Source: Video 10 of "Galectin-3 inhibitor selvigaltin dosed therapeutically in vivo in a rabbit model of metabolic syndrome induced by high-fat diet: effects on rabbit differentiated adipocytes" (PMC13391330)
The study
Male New Zealand White rabbits ate regular or high-fat diet for 12 weeks; some high-fat animals received oral selvigaltin (0.3, 1.0 or 5.0 mg/kg) in the last four weeks. Preadipocytes from their visceral fat were differentiated into adipocytes in culture, and the authors test their mitochondria, oxidative stress and lipid storage.

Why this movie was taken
It appears to be one of the live dihydroethidium (DHE) timelapses, one per animal group. DHE, once oxidised, binds nuclear DNA and fluoresces; the authors measure its signal inside nuclei as an indirect index of superoxide. Single panel, 63x oil objective, 13 frames, one every 15 s over 180 s. No clock, scale bar or label is printed. The colour scale (grey to red, yellow and white) is not explained; it probably codes intensity. The file has no caption, so the animal group is unsure (possibly regular diet with vehicle or high-fat diet with 5.0 mg/kg).

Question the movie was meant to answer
Does the DHE signal in the nuclei change over three minutes, and how?

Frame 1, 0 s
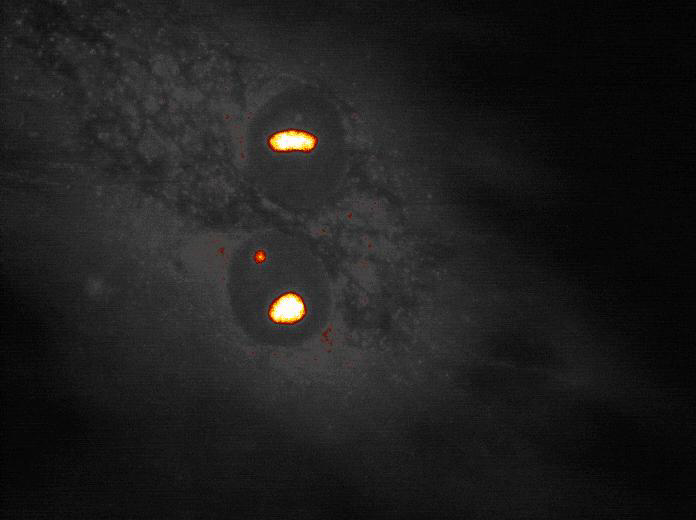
These are rabbit visceral-fat cells, differentiated in culture into adipocytes that store triglyceride and burn fuel in their mitochondria. Electrons leaking from the respiratory chain, along with NADPH oxidases, make superoxide. DHE enters the living cell and is oxidised, by superoxide to 2-hydroxyethidium and by other oxidants to ethidium; these cationic products fluoresce strongly once bound to nucleic acid. The movie asks whether they build up in the nuclei over three minutes, a readout of oxidant production that is not specific to superoxide.

At the start, two oval nuclei lie close together, in neighbouring cells or one binucleate cell; no clear boundary between them settles which. Oxidised dye is already concentrated in compact bodies inside each: one elongated body in one nucleus, a large and a small one in the other. Their size, number and smooth outline suggest nucleoli, where abundant ribosomal RNA could bind the dye. The surrounding nucleoplasm, which holds most of the DNA, is dimmer than the cytoplasm, so little product seems bound to chromatin yet. The cytoplasm is granular, with rounded patches and dark gaps that may be organelles and lipid droplets, and only scattered specks reach the higher signal range. This is a baseline, not a rate: earlier dye loading could account for the nucleolar signal.

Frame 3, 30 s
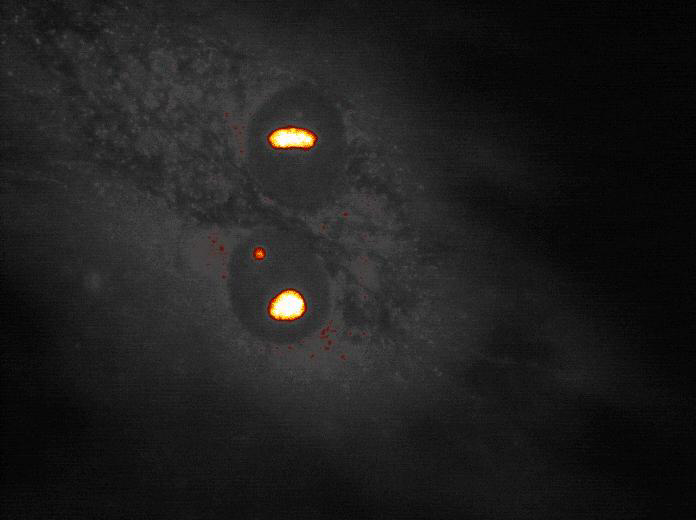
Over these 30 s the cells add little, if any, detectable oxidised DHE to their nuclei. The presumed nucleoli keep their size and shape, the small one stays far dimmer than its large neighbour, and the nucleoplasm remains darker than the cytoplasm, so chromatin shows no visible gain of product. The large nucleoli already sit near the top of the display scale, however, so a modest rise inside them could be hidden.

The only hint of change is in the cytoplasm hugging the nucleus with two nucleoli, where slightly more specks cross into the higher signal range on two sides. If real, this could be oxidised dye gathering in mitochondria, which attract cations, or binding cytoplasmic RNA, before any nuclear rise. But the specks are close to the colour threshold, and a slight focus change or noise could produce the same pattern, so they do not yet show a rise in superoxide.

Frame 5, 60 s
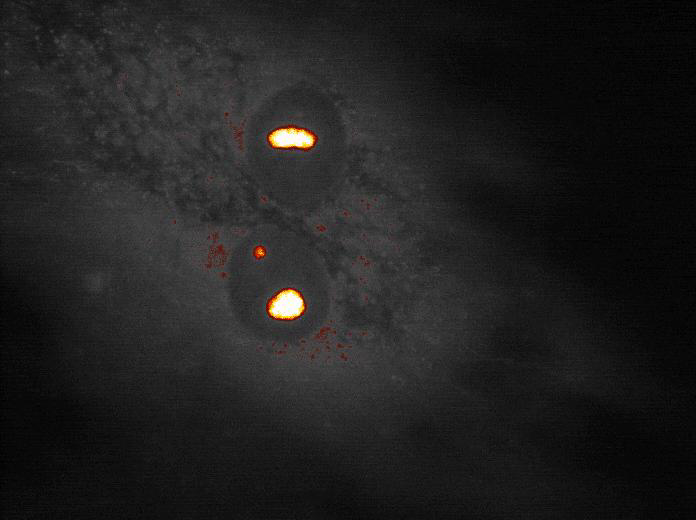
The cells now show a small, widespread gain in signal. The perinuclear specks barely change until 45 s, then by 60 s become denser beside both nuclei and appear more often in the granular cytoplasm. The presumed large nucleoli brighten: the top of the display range fills more of their interior, most clearly in the elongated one, while their outlines hold. The small nucleolus also brightens slightly. The nucleoplasm, flat until 45 s, rises by about 5% in both nuclei, though it stays darker than the cytoplasm, which gains a similar amount.

Ongoing DHE oxidation could do this, with the cationic product collecting in mitochondria, on RNA and on chromatin. But nearly all the rise falls within one 15 s step, and nucleoplasm, nucleoli, cytoplasm and blurred, out-of-focus parts of the cell share it. A step in illumination or camera gain therefore explains it at least as well, and blurred cytoplasmic light may add to the nucleoplasm. Oxidation by the imaging light is also possible. The rise is not nucleolus-specific, and one step does not give a rate of superoxide production.

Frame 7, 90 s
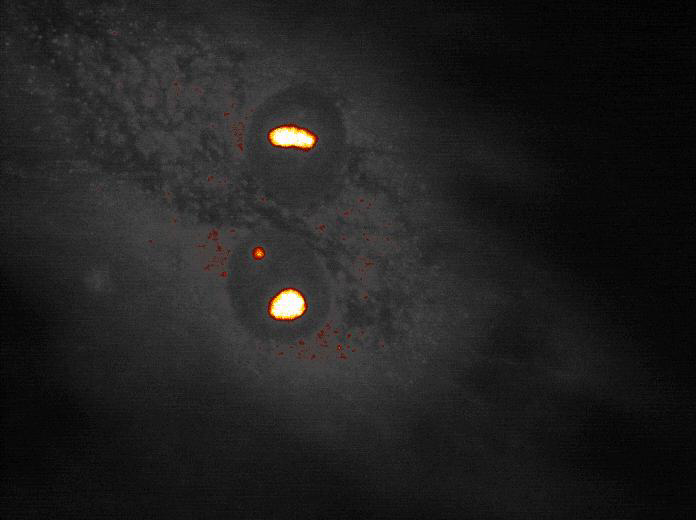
The cells' signal dips and recovers, so part of the 60 s jump looks like frame-to-frame fluctuation, yet it does not return to the starting level. At 75 s the specks thin around both nuclei, the nucleoli dim, and nucleoplasm and cytoplasm each lose about 2%. By 90 s all have recovered, and the nucleoplasm of both nuclei is about 8% brighter than at 0 s. Product bound to nucleic acid is unlikely to leave every compartment and return in 15 s, so the dip is probably an illumination change. The standing diffuse gain could be slow oxidation, a lasting imaging change or blurred cytoplasmic light, since the cytoplasm gains about 5%. The small nucleolus shows no net gain, and the large ones are near the display ceiling.

The nucleus with the elongated nucleolus is probably turning. This nucleolus has swung by about 4° since 60 s, and a faint spot in the nucleoplasm beside it swings around it in the same direction by a similar amount. Such shared movement fits rotation of the nucleus better than a shifted focal plane or remodelling of one nucleolus.

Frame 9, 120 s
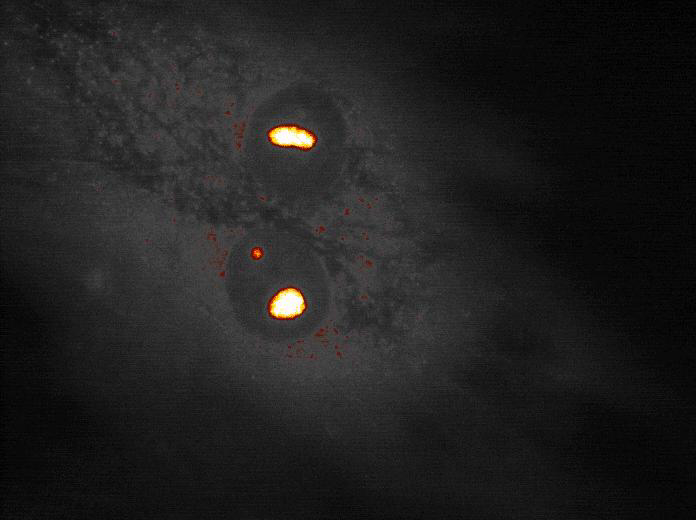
The cells add no further oxidised DHE to their nuclei over this interval. The nucleoplasm slips by 1–2% but stays about 6% above its starting level, so the gain has levelled off rather than reversed. The large nucleoli keep their outlines, and their bright interiors fill no further; by 120 s they look slightly less full. The small nucleolus dims at 105 s and only partly recovers, leaving it slightly below its 90 s brightness. Slow oxidation may be roughly balanced by bleaching or loss of product, or be too slow to resolve here; the centres of the large nucleoli could still hide a rise near the display ceiling.

Cytoplasmic specks thin out next to the nucleus with two nucleoli, but become somewhat denser in the granular cytoplasm on its far side. Several groups persist in nearly the same places, far more than chance overlap would give, so they are probably real, fairly stationary structures, such as mitochondria, RNA-rich cytoplasm or autofluorescent lysosomes. A small focus change could explain this uneven shift without any fall in superoxide. The other nucleus keeps turning slowly, its elongated nucleolus and the faint spot again moving the same way.

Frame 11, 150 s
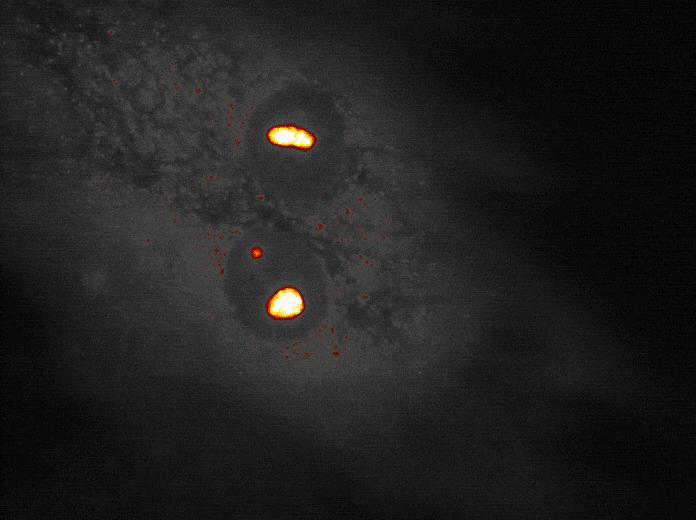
The cells again add no visible oxidised DHE to their nuclei. The nucleoplasm changes by 1% or less, remaining darker than the cytoplasm but above its starting level. The nucleoli slip slightly: the large ones keep their size, but their brightest interiors are less full by 150 s, and the small nucleolus loses roughly a tenth of its displayed brightness. The cluster of specks beside the nucleus with the elongated nucleolus thins by 135 s and remains sparse, while several groups around the other nucleus persist. A fall in the small nucleolus without an equal fall around it is unlikely to be illumination alone; bleaching, loss of dye from RNA or movement out of the focal plane would fit. It is not evidence that superoxide fell.

The elongated nucleolus now shows a clearer waist between two unequal lobes. A faint waist had already appeared as this nucleus turned, but none was seen in the first 45 s, when the interior was no fuller than now, so a drop below the display ceiling is not enough to explain it. Turning may expose a groove in one body or two touching nucleoli; some change of shape is also possible. Nucleolar merging takes hours in human cells (PMC6879204), and nothing here shows splitting.

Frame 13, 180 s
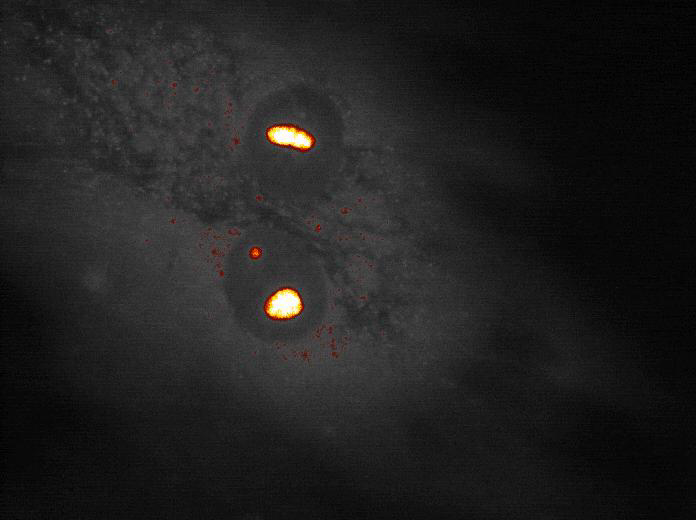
The cells end the recording without a sustained gain of oxidised DHE in their nucleoli. Specks beside both nuclei become denser by 165 s, then partly thin by 180 s, and the brightest interior of the large round nucleolus rises and falls with them, probably through focus or illumination. The elongated nucleolus keeps most of its 165 s filling. The small nucleolus, well below the display ceiling, recovers a little but ends about a tenth dimmer and smaller in displayed area than at 0 s. Meanwhile the nucleoplasm of both nuclei ends about 7% brighter than at 0 s, though still darker than the cytoplasm, which gained about 5%.

The nucleus with the elongated nucleolus has turned by about 13° over three minutes: the nucleolus and the faint nearby spot moved together, while the line joining the other nucleus's two nucleoli hardly turned. The waist varies in depth but persists, fitting a body turned to a new view rather than splitting.

Over three minutes, then, nuclear DHE stays mainly nucleolar, with a small diffuse rise that could be slow oxidation, imaging change or blurred cytoplasmic light. This one field cannot identify the animal group or show a selvigaltin effect.

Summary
These cultured rabbit adipocytes oxidise DHE as their mitochondria and oxidases release superoxide and other oxidants; the cationic products fluoresce once bound to nucleic acid. From 0 s, the product is concentrated in presumed nucleoli, probably on ribosomal RNA: one elongated body in one nucleus, a large and a small one in the other. The nucleoplasm, which holds most of the DNA, stays darker than the cytoplasm throughout.

Between 45 and 90 s a small diffuse gain appears: the nucleoplasm of both nuclei rises about 8% above its start and the cytoplasm about 5%, then both hold at roughly 7% and 5% by 180 s. Nucleoli share the brief peaks at 60 and 90 s but keep no gain; the small one ends about a tenth dimmer than at 0 s. Specks rise and thin with the same fluctuations, yet remain more numerous than at 0 s. Swings shared by every compartment suggest illumination changes, perhaps over slow oxidation. One nucleus also turns by about 13°.

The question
Partly answered. The nuclei show no sustained nucleolar gain, but their dim nucleoplasm brightens by about 7% over three minutes, mostly in steps at 60 and 90 s. Because cytoplasm and blurred parts of the cell brighten similarly, this cannot be assigned to product on chromatin: illumination, blurred cytoplasmic light and slow oxidation all remain possible. The opposite trend in the small nucleolus argues against illumination alone and may reflect bleaching, dye loss or focus. A rise at the centres of the large nucleoli could be hidden near the display ceiling, although their outlines do not grow, so raw intensities are needed. DHE fluorescence alone is not specific for superoxide. With one field and an uncertain animal group, the movie says nothing about diet or selvigaltin.

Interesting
Nuclear DHE is mainly nucleolar, and the nucleolar and nucleoplasmic signals end the movie moving in different directions. A whole-nucleus measurement would blend them and could partly report nucleolar size and RNA content. The pattern is clear, its RNA basis likely. Test with a nucleolar marker, RNase on fixed, permeabilised cells, and separate nucleolar and nucleoplasmic measurements.

Several cytoplasmic speck groups recur in nearly the same places and are denser at 60 and 180 s than at 0 s. They could be mitochondria holding cationic product, RNA-rich cytoplasm or autofluorescent lysosomes. I am fairly sure they are real structures, but unsure of their identity; much of their rise may be the diffuse gain lifting them over the display threshold. Test with organelle markers, unstained controls, mitochondrial uncoupling and focus-locked imaging.

The elongated nucleolus and a faint spot beside it turn together by about 13°, while the other nucleus barely turns, so one nucleus probably rotates on its own. Cytoskeletal forces are a plausible cause. A waist appears in the nucleolus during the turn; whether it marks two touching nucleoli or a groove brought into view is unsure. Test with a chromatin label and live fibrillarin or nucleophosmin imaging in z-stacks, with and without microtubule drugs.

